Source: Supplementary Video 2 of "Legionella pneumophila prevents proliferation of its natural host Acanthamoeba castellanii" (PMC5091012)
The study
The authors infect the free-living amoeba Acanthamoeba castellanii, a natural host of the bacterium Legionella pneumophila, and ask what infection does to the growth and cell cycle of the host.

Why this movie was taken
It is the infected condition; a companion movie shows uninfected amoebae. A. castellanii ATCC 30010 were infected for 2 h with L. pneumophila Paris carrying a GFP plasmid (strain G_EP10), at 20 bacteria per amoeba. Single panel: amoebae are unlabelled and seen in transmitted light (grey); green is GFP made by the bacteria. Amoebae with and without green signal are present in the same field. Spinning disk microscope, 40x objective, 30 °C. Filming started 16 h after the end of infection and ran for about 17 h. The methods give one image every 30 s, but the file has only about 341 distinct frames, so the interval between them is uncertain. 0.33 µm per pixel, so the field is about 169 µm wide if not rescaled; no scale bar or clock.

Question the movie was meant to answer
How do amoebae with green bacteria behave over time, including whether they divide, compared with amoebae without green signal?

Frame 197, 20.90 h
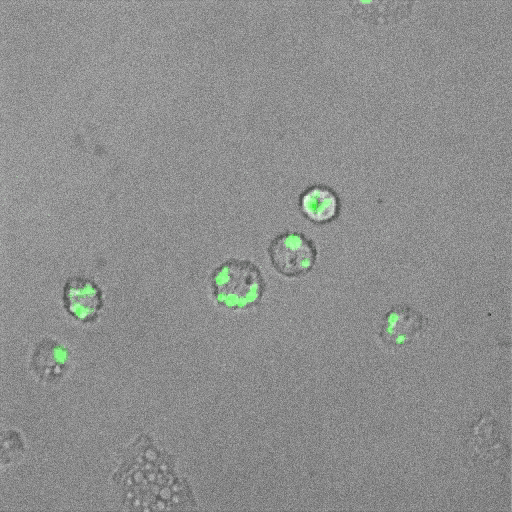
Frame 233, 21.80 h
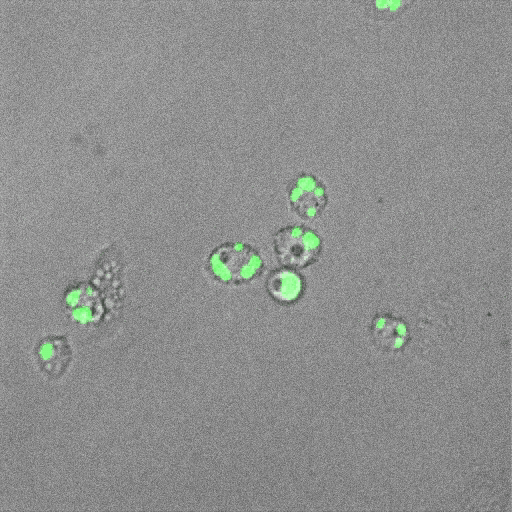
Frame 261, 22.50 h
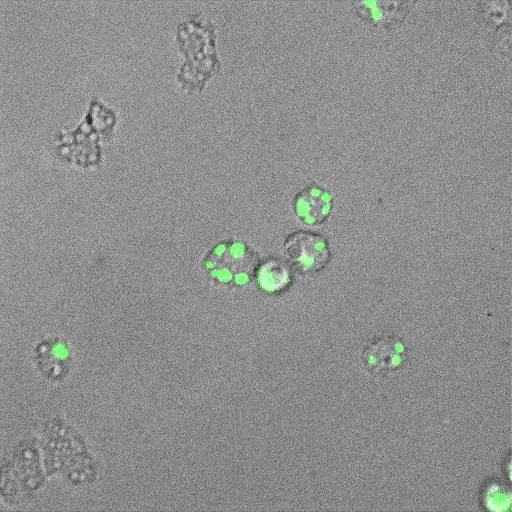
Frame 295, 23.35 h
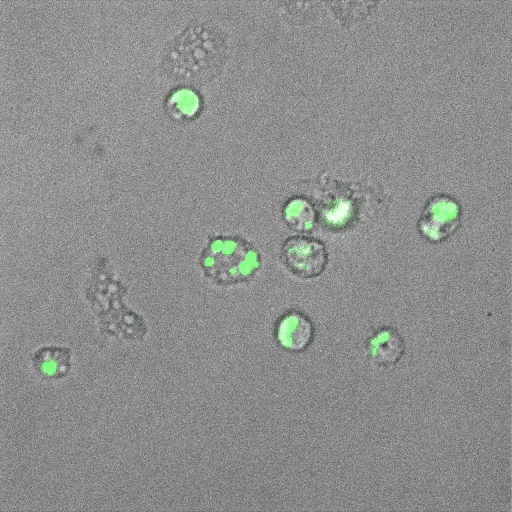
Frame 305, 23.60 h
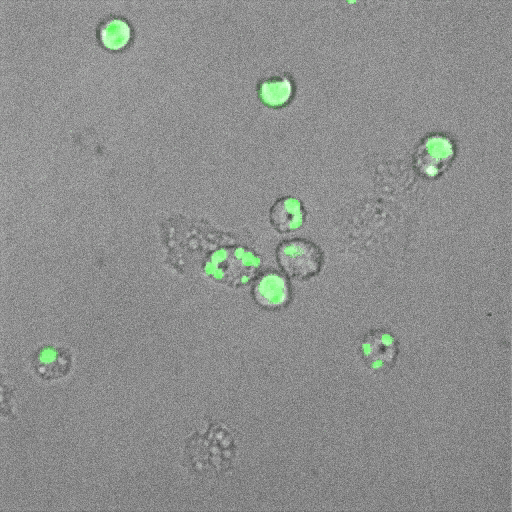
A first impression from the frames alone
Infected hosts lose and regain attachment, sometimes with a drift in between. Seen: GFP-positive spheres become grey, attached cells that hold position for hours (from about 21.2 h) or more than an hour (from 26.15 h). The central host, attached since 16 h, rounds at 30.25 h, drifts, slows from 30.85 h and is grey and attached from 31.50 h. Established: Legionella effectors impair migration of infected phagocytes. Inference: these hosts are alive with fluctuating adhesion rather than dying or encysting, so a host could be transported with its bacteria and settle elsewhere. That dispersal route differs from lysis or host crawling, but only a few cases are seen in one field.

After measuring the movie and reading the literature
Infected amoebae can come loose and settle again
In one film, two amoebae full of Legionella were followed as they came loose, drifted and settled again about 60-75 micrometres away; crawling amoebae without visible bacteria were touching the host at 8 of 9 loosenings by eye, but whether the touch is the cause is not settled.

Limits first: attachment and viability are not labelled, there is one infected field, and the only other movie is uninfected, so neither repeat nor mechanism can be tested.

The first reader saw infected amoebae lose and regain attachment. The pixels support this in three hosts: two complete cycles and one arrival. Infected hosts sit for hours as small grey discs. A loosened host rounds, gains a dark rim and moves. Loose hosts all travel up and left, mostly at 1.7-3.1 um/min, so a slow current carries them.

The host above the pair is the lower host of the opening frames. It left at 19.55 h, rolled past others and was flat again about 62 um away at 21.2 h, staying about 6 h. The central host left at 30.25 h and was flat by about 31.5 h, roughly 70-76 um away. A third drifted in and settled at the top edge. Another floater crossed while the central host was settling, so the current had not stopped; that host later shifted about 10 um against it. Rim darkness fell in all three on settling (48 to 31, 53 to 29, 46 to 33), but rose again to 36 and 42 late in the two cycling hosts, close to a merely lodged sphere at about 41. Rim darkness alone therefore does not prove adhesion.

A possible trigger appeared. By eye, a crawling GFP-negative amoeba touches the host at or just before 8 of 9 loosenings. An automated measure on isolated hosts finds contact before 4 of 7, against 16% of host-time, p = 0.015. Several results count against it as the cause. Three clustered events carry the result: without them it is 2 of 4, p = 0.12. Most contacts did nothing (17 of 21). One host let go untouched, and the first cycling host was already rounding before it was touched. Contact may be the last push on a host whose hold is already failing, or coincidence.

The paper already reports half: infected cells round up and adhere less, and about 31-53% float, depending on Dot/Icm; they are not cysts. Resettling of single hosts and neighbour contact were not found in what I read. Nearest relatives are tupanvirus-infected Acanthamoeba that lose adherence and bunch, and epithelial cells squeezing out infected neighbours.

Dispersal of intact hosts stays inference. The test is contact-scored tracking in many fields with a viability dye and interference reflection, at low and high density of uninfected amoebae.

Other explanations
(a) Host-intrinsic loss of adhesion, contact coincidental or merely the last push. For: frame-467 host rounds alone over about 1 h; case 1 rounds progressively before contact; most contacts harmless. Against: 8 of 9 contacts by eye. About 0.4.
(b) A flow pulse or knock. For: four losses within 27.25-27.75 h. Against: one after another, while the central and edge hosts stay. About 0.15.
(c) Settled cells are dead, stuck or trapped. For: lodged sphere has rim values overlapping late settled values; no viability dye. Against: visibly flattened, lobed and changing shape after being round, and case 3 moves against the current. About 0.15.
(d) Focus or display artefact. Neighbours in the same frame keep their look and the host changes position. Below 0.05.
(e) Identity swap at 3-min steps. Case 1 passes close to other hosts but stays separate in close-ups. About 0.1 for case 1, lower for case 3.
(f) Encystment. The paper finds no cellulose wall on infected round cells. Unlikely.

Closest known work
Nearest: PMC5091012 (source; passages and Fig. 3 opened): same cells, Dot/Icm-dependent loss of adhesion as a population percentage. Left as new: single hosts resettling (2 cycles, 1 arrival) and a possible contact trigger.
PMC6336878 (passages opened): tupanvirus-infected A. castellanii round up, lose adherence and bind uninfected amoebae in bunches; contact leads to aggregation, not dislodging and resettling.
PMC9257086 (passages opened): uninfected epithelial cells crawl and squeeze out bacteria-infected neighbours; similar mechanics, but needs cell-cell adhesion in a sheet.
PMC5840211 (review, passages opened): Legionella inhibits migration of Dictyostelium and immune cells through Icm/Dot, not by cytotoxicity; about migration, not reattachment.
PMC11592243 (abstract only): Dictyostelium adhesion under shear, no infection.
Seven searches of open-access titles and abstracts gave no report of reattachment; this is a limited search.

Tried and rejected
My first submission cited a 'lodged sphere' edge value of 36-58; that track was seeded on a neighbouring attached host, so it is withdrawn. Re-seeded in a check the sphere gives about 41, though its track moves beside a neighbour and may be partly contaminated. Edge darkness overlaps between hosts and late in cases 1 and 3, so it is used within host only.
First contact detector (p = 0.0003) counted the host's own fringe (33% of host-time) and was discarded. The second over all hosts (p = 0.00007) gave false contacts for the two touching central hosts and zero baselines for others; that p is not used. A check (isolated hosts, p = 0.015) is post hoc, with hand-picked event frames, and does not survive dropping the cluster (p = 0.12). Events 605 and 643 are visible contacts that the detector missed.
The hand-seeded tracker of a check jumps to neighbours after some detachments. Mean interior brightness did not separate loose from settled cells. No reattachment rate and no uninfected detachment rate were measured.

